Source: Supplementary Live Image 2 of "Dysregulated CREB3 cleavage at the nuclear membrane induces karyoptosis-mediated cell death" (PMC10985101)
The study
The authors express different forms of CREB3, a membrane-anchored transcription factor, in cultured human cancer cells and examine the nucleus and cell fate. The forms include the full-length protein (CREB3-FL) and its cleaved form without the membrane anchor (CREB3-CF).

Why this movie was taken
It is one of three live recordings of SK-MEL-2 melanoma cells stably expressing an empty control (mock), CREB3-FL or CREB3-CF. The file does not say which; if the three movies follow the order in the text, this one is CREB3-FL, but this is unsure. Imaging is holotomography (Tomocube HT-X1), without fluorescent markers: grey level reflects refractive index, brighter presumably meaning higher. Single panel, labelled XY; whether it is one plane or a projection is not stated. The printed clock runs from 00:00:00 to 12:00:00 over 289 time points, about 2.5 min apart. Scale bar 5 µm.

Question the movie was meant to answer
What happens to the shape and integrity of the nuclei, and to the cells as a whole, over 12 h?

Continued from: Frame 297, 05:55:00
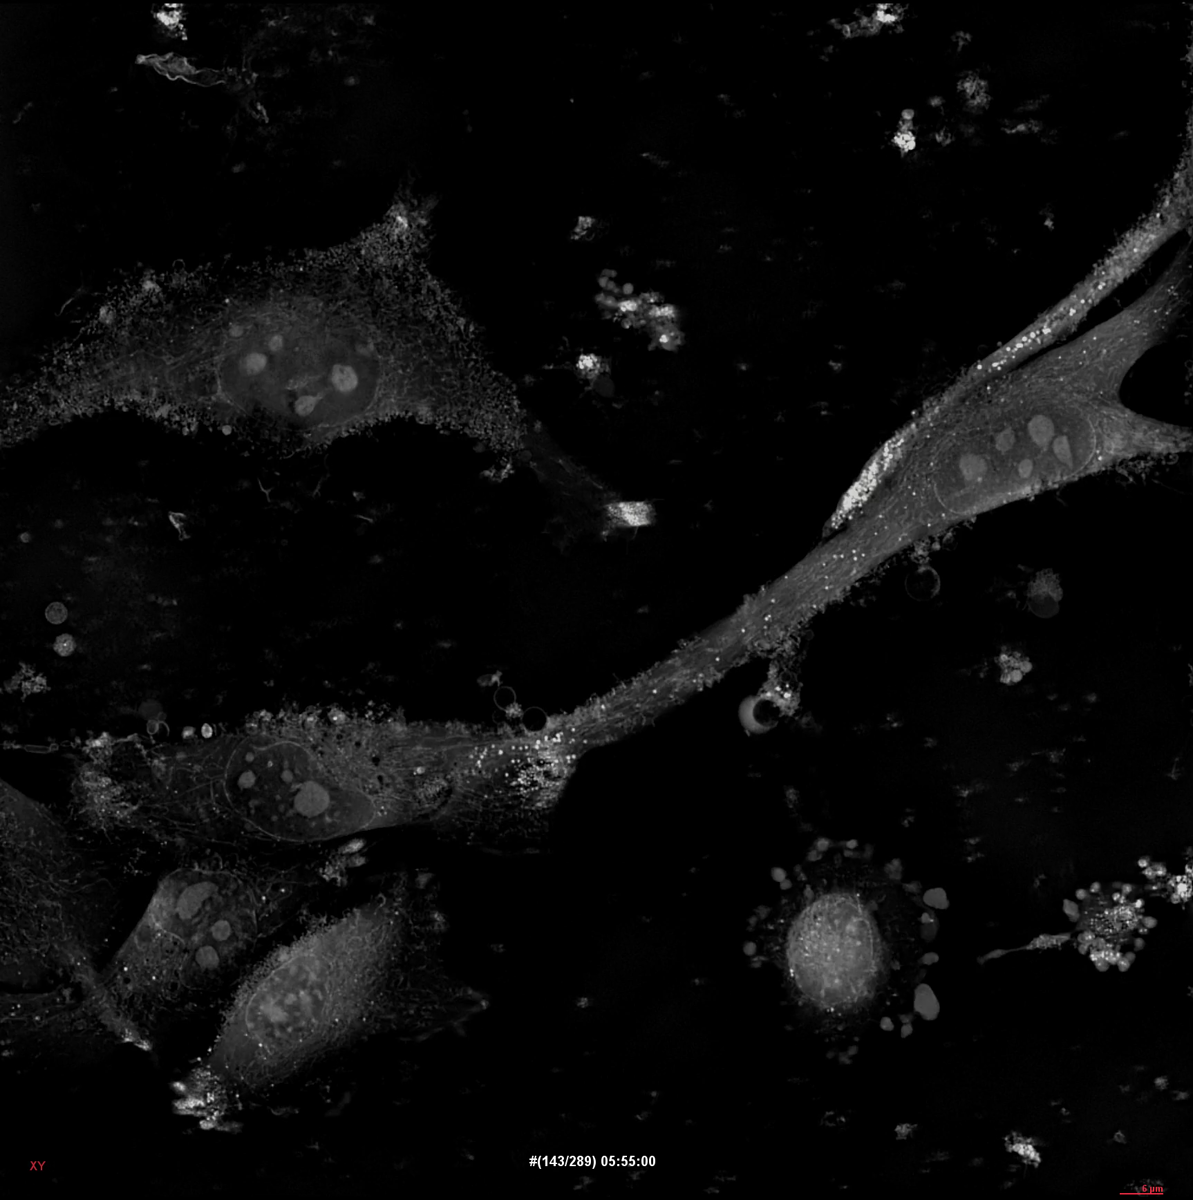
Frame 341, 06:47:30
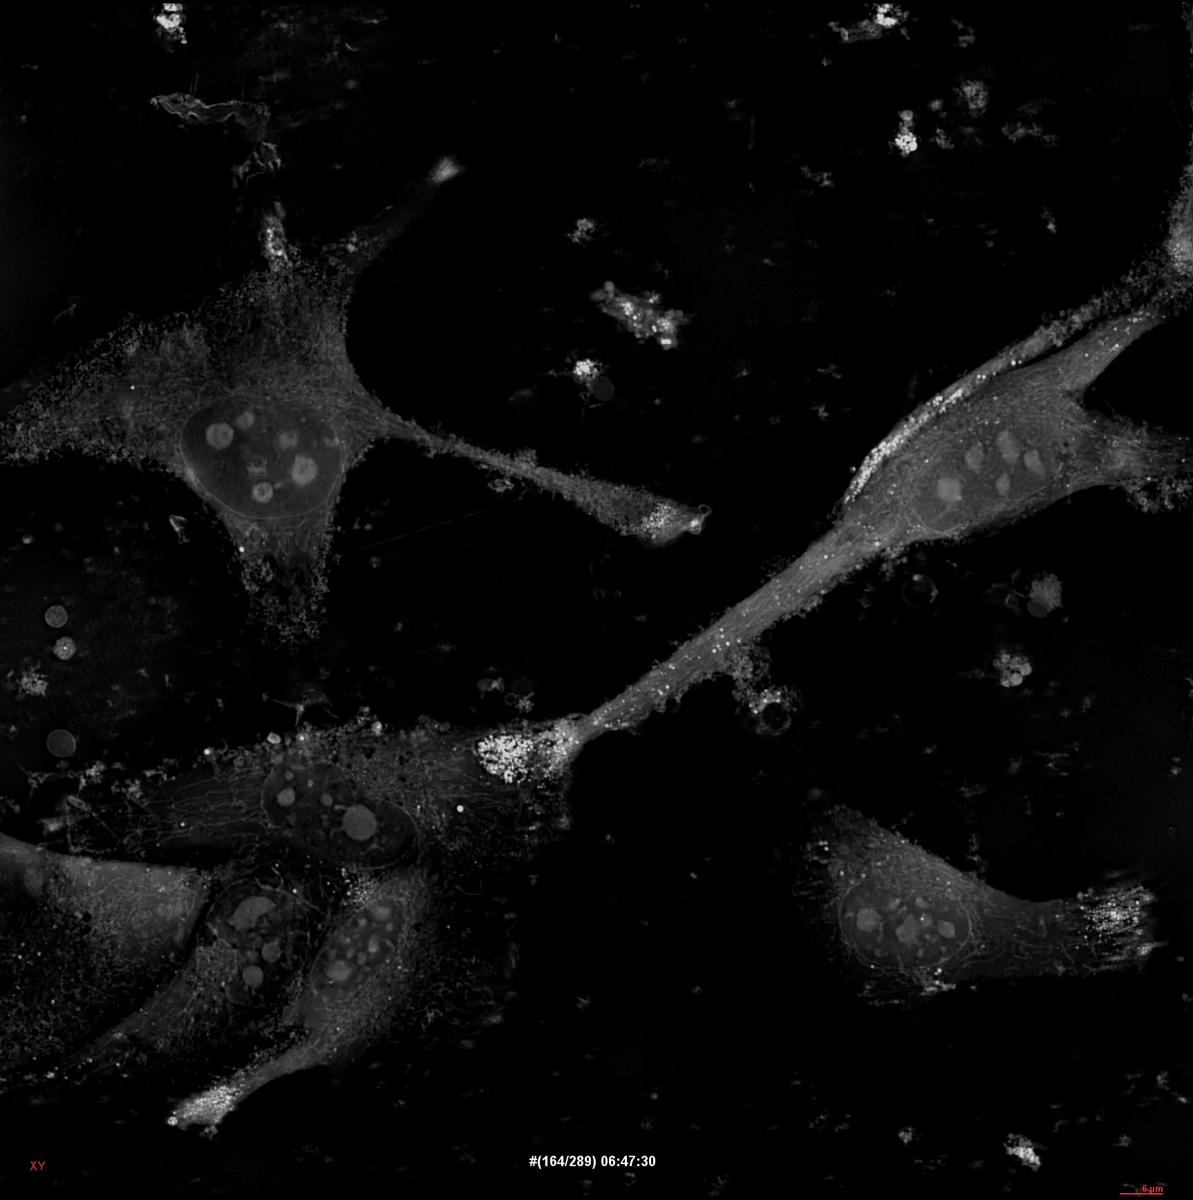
The lowest cell did divide: both products now have interphase nuclei, which makes apoptosis very unlikely even though chromosomes were never resolved. The lagging right daughter resorbs most of its surrounding blebs by about 06:22 as nucleoli become distinct. It then becomes a spindle and, between 06:30 and 06:40, spreads abruptly, showing a continuous nuclear rim around several nucleoli. Its earlier delay was therefore slow recovery, not failure.

The daughter spreads along the thin thread leading to the beaded remnant, which widens into a granule-rich arm. The remnant was therefore probably an adhesive trace of the mother's process, kept through mitosis and reused to guide spreading, rather than debris. The left daughter thins and draws out a granular tail; its nucleus now has a clearer outline and several small nucleoli.

The triangular cell grows a new process from about 06:02, and its nucleus follows by roughly 10 µm while its opposite arm narrows into a strand. The central nucleus drifts back about 4–5 µm. Neither visibly ruptures.

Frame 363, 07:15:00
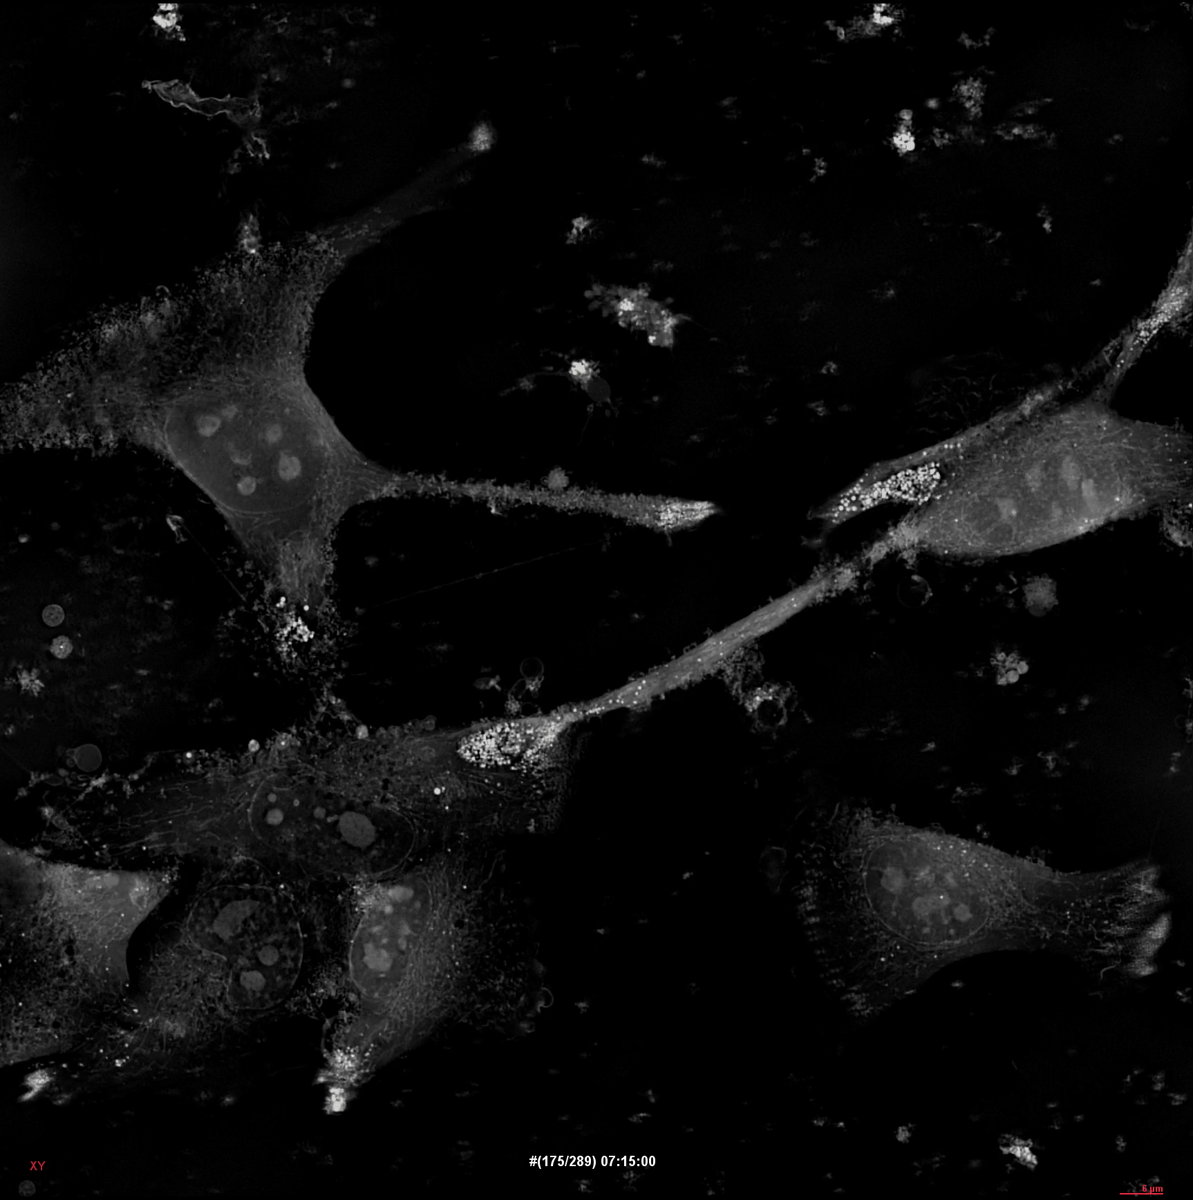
The central cell resumes moving its body away from its long tail, this time by sharply narrowing the junction between them. The nucleus travels about 7 µm while the rear rounds off and the tail, still attached, thins. One front arm also narrows to a strand, suggesting that contraction is committing the cell to its other front. The rim blurs, probably because the body thickens, and the nucleoli begin to look stretched across the cell's long axis, so the nucleus itself is being compressed along it; they stay distinct, arguing against gross mixing of nuclear contents. The upper cell's granule-packed tail stops retracting and, from about 07:02, spreads past the central cell's rear as a pointed foot.

The left daughter's tail recoils nearly 20 µm within one 2.5 min interval at about 06:52, fitting adhesion release, then regrows part of the way, and the cell spreads broadly on the opposite side. The right daughter flattens into a wide lamella and its nucleus follows by about 5 µm, so both remain viable.

The incoming cell's edge draws back from the indented lower-left nucleus, whose notch stays deep and sharply rimmed around dense cytoplasm; the notch therefore does not depend on pressure from that cell. The triangular cell's nucleus tapers slightly as its arms tighten.

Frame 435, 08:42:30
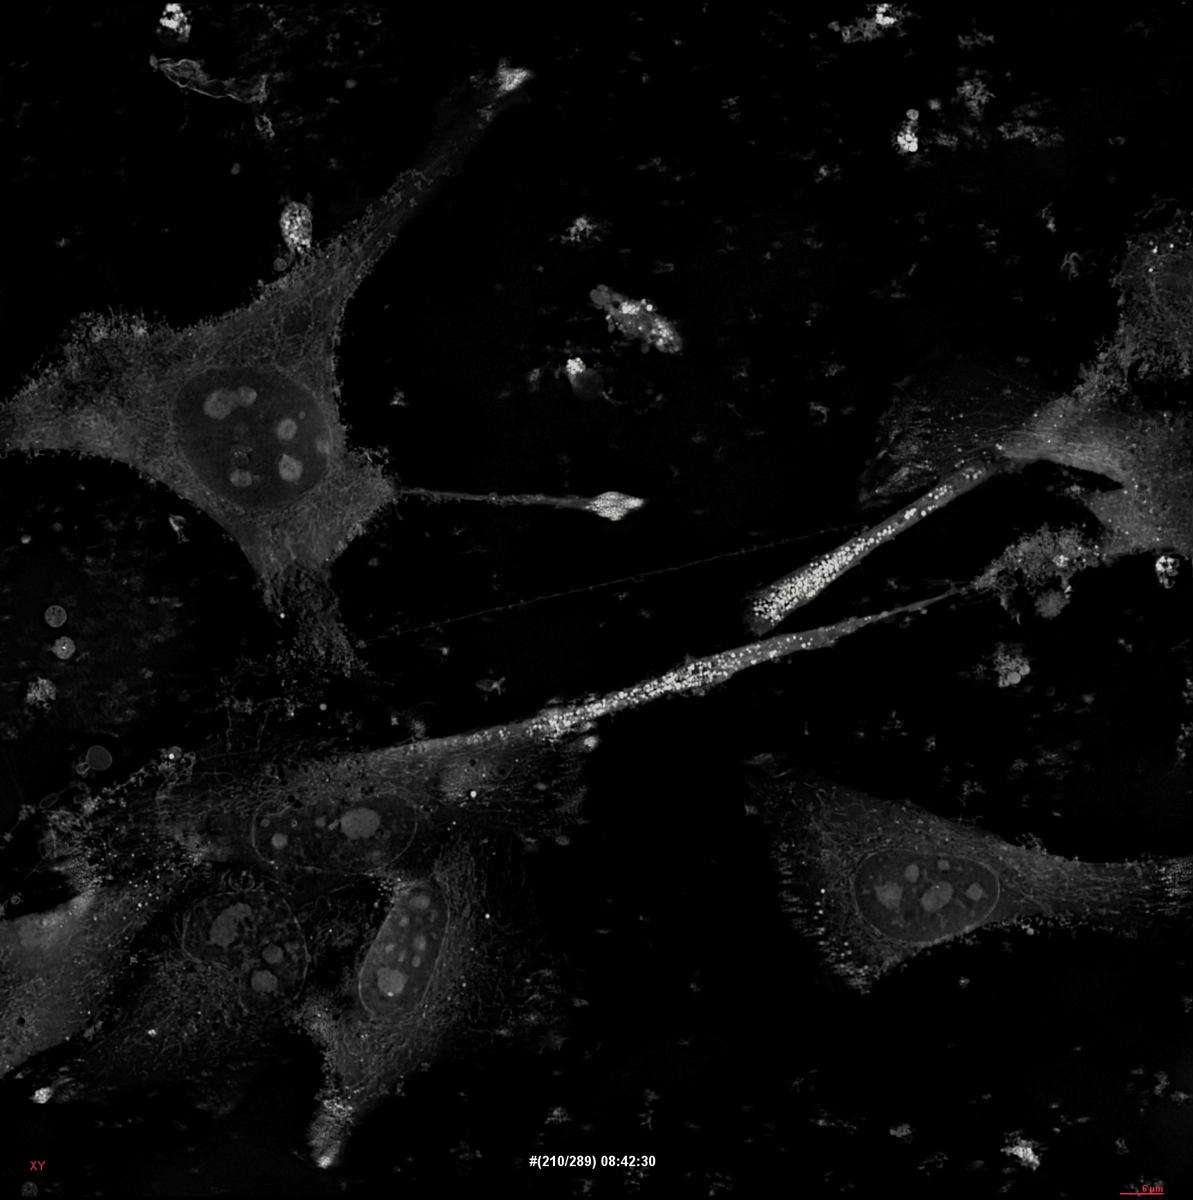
The central cell detaches from its long rear strand and creases its nucleus as it contracts. Between about 07:25 and 07:40 its body becomes compact, its nucleoli look drawn out across the cell's axis, and one or two sharp dense lines cross the nucleus, probably folds of an envelope that has slack once the nucleus rounds. In epithelial cells, rounding is known to wrinkle nuclei reversibly without rupture (PMC13650492). The lines are gone by about 08:00, when a nuclear area with one large nucleolus remains, so the deformation reverses without visible mixing of contents. The cell stays at the edge of view, part of it outside.

The strand comes apart at the cell's rear between about 07:30 and 07:42. Its free end draws back about 20 µm by 07:57, then sends out a thin thread along the same track; by 08:42 granules have moved forward along the thickening strand. This regrowth, merging with the upper lower-left cell, suggests a living process of that cell, so my calling it the central cell's tail may be wrong; a severed, still active tail is possible. The upper cell's granular foot extends about 15 µm by 07:57 and straightens under tension, while a thin lamella fans out at its base.

Both daughters keep smooth, continuous nuclear rims around distinct nucleoli. The triangular cell's nucleus rounds up as its upper arm lengthens and its opposite arm thins to a thread, confirming that its tapering was reversible. The indented nucleus changes little.

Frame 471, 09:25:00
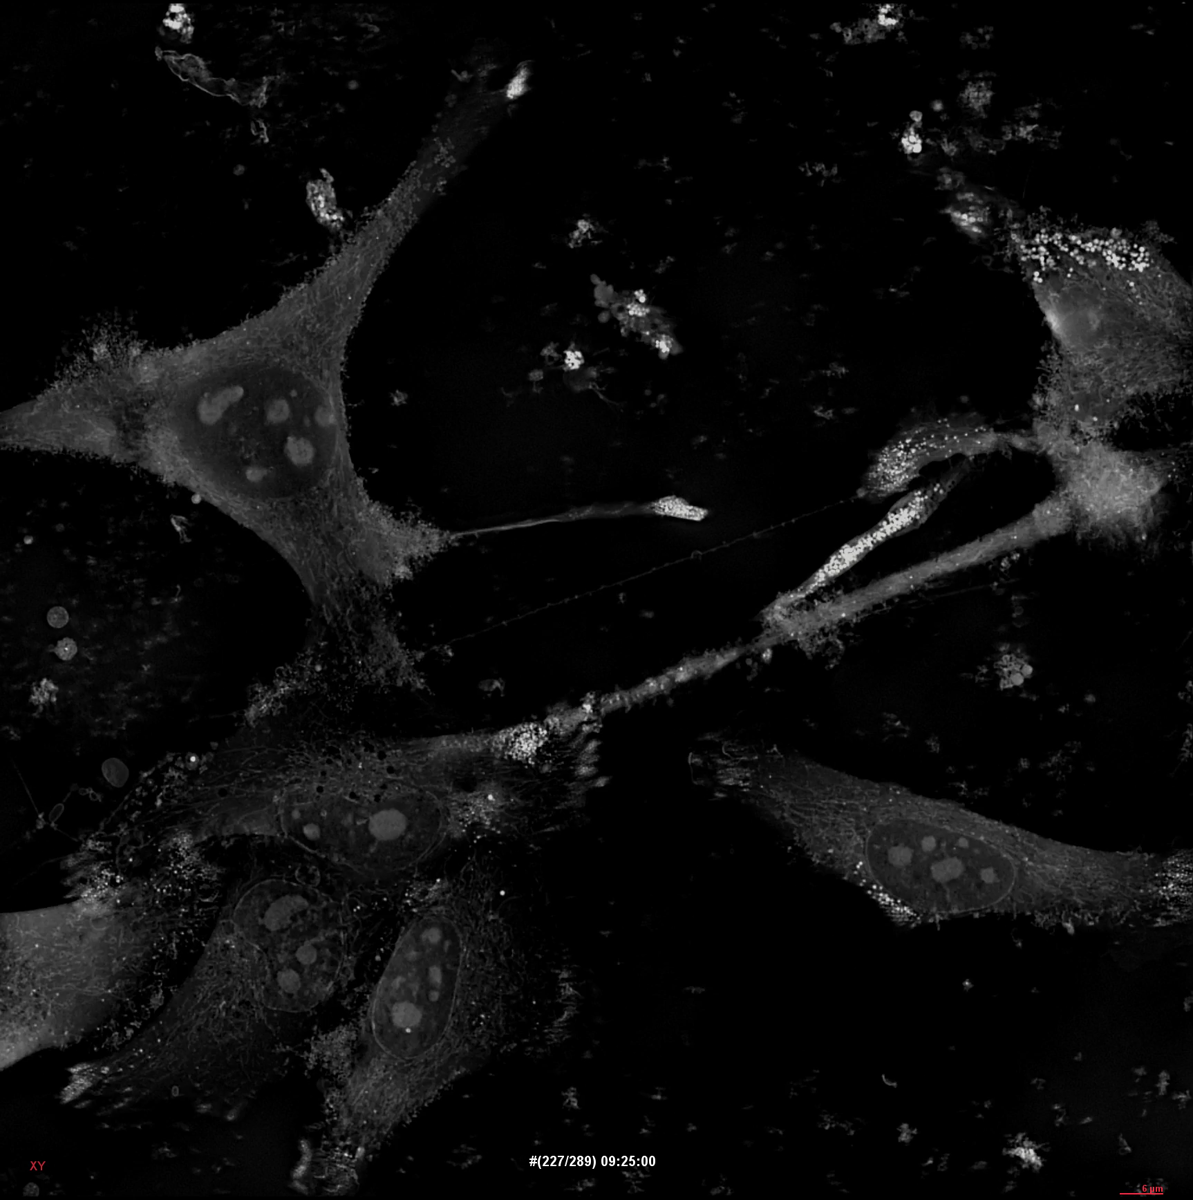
A cell at the junction beside the upper cell, probably the central cell whose body has stayed there since its rear detached, contracts from about 09:02 into a compact, dense body. A faint nuclear area with a nucleolus can be seen in it until about 09:12; after that the body is uniformly granular. It keeps its processes, so early mitotic rounding, as in the lowest cell, or contraction or stress remain possible. The fan-shaped lamella beside it shrinks as granules fill it.

The long strand and this cell re-establish a continuous bridge by about 09:10, although contact cannot be told from fusion. The strand's granules then retreat about 20 µm toward the upper lower-left cell, probably by microtubule transport or contractile flow, supporting its identity as that cell's living process.

The upper cell moves back into view, with a rimmed nucleus and the irregular nucleoli it showed before, clear at 09:17; later blurring does not prove rupture.

The indented nucleus moves about 5 µm but keeps its notch, with a rim lining it, and its small round edge body, so this shape is stable rather than a passing deformation. The right daughter withdraws its lower edge and extends its front, repolarising as a spindle. Both daughters' nuclei remain continuous.

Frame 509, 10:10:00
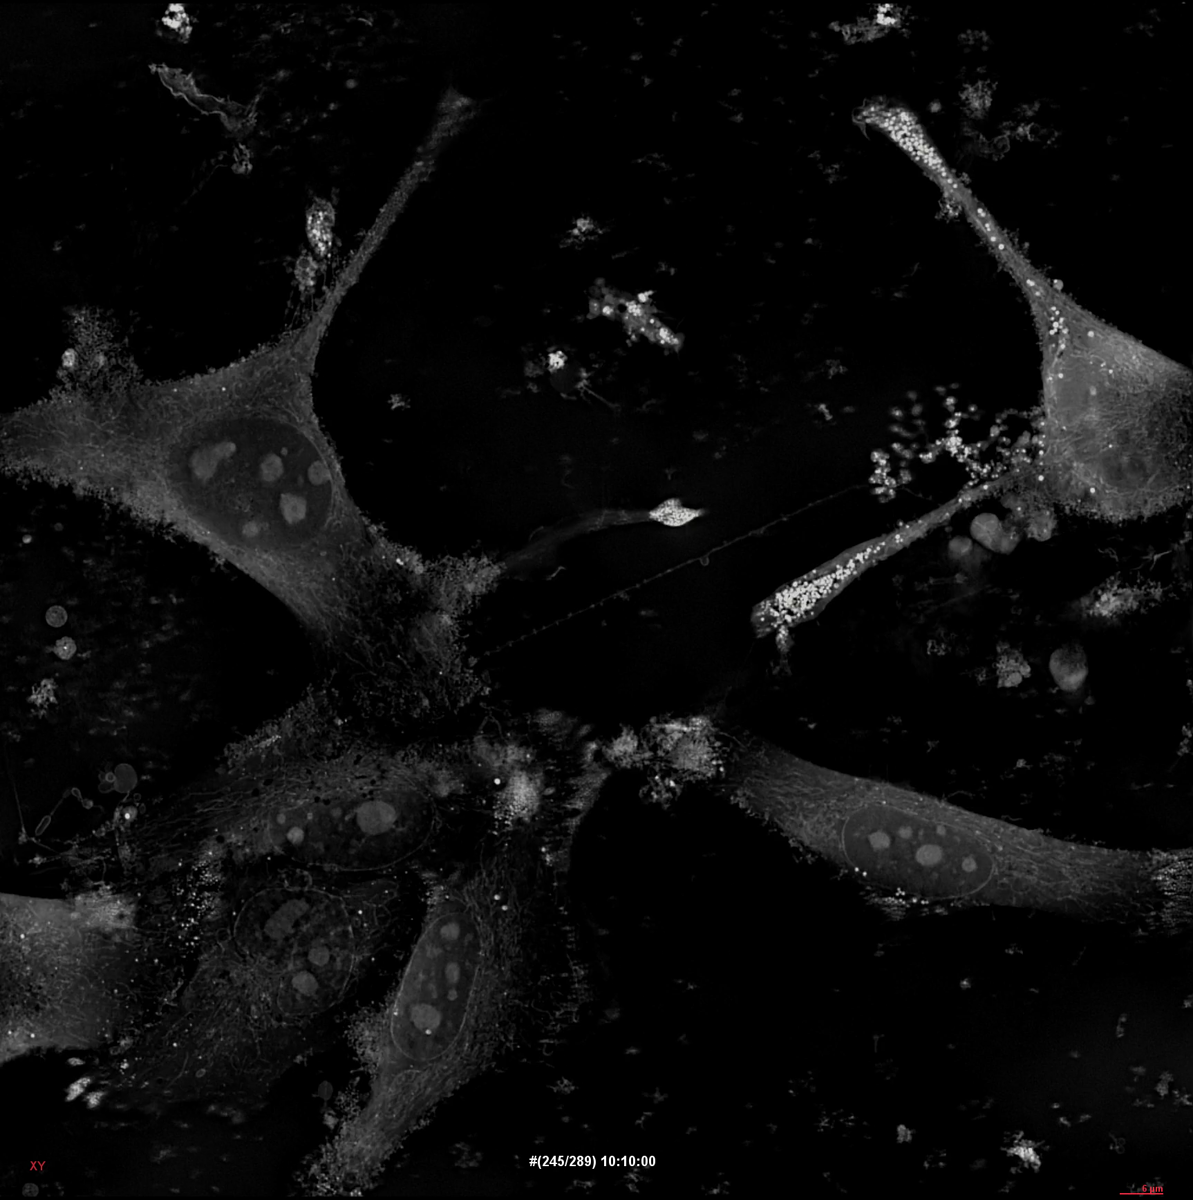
The compact cell, probably the central one, lets go of all its processes and rounds up, repeating the course of the cell that divided. Between 09:25 and 09:30 the long bridge parts and the fan is left behind as clustered granular bodies, probably abandoned cytoplasm. The cell then stays a granular rounded body for about half an hour while it slides out beside the upper cell, and is largely out of the plane at 10:05. By 10:10 several smooth spheres, roughly 4–5 µm wide, lie at two sites about 20 µm apart. Blebbing around a division would produce this, and so would apoptotic fragmentation; no chromosomes or nuclei are resolved, so only respreading would decide.

The bridge's rapid parting suggests tension failure as the cell rounds. One portion collapses toward the upper lower-left cell and another lingers at the granular foot's tip, then separates from it, ending as a mass beside the right daughter. The upper cell fills a long, straightening process with granules, so it remains active.

The triangular cell's nucleus moves about 7 µm, nucleoli in register, as its upper arm thins. Both daughters and the lower-left cells keep continuous rims; the upper cell's nucleus is too blurred to judge.

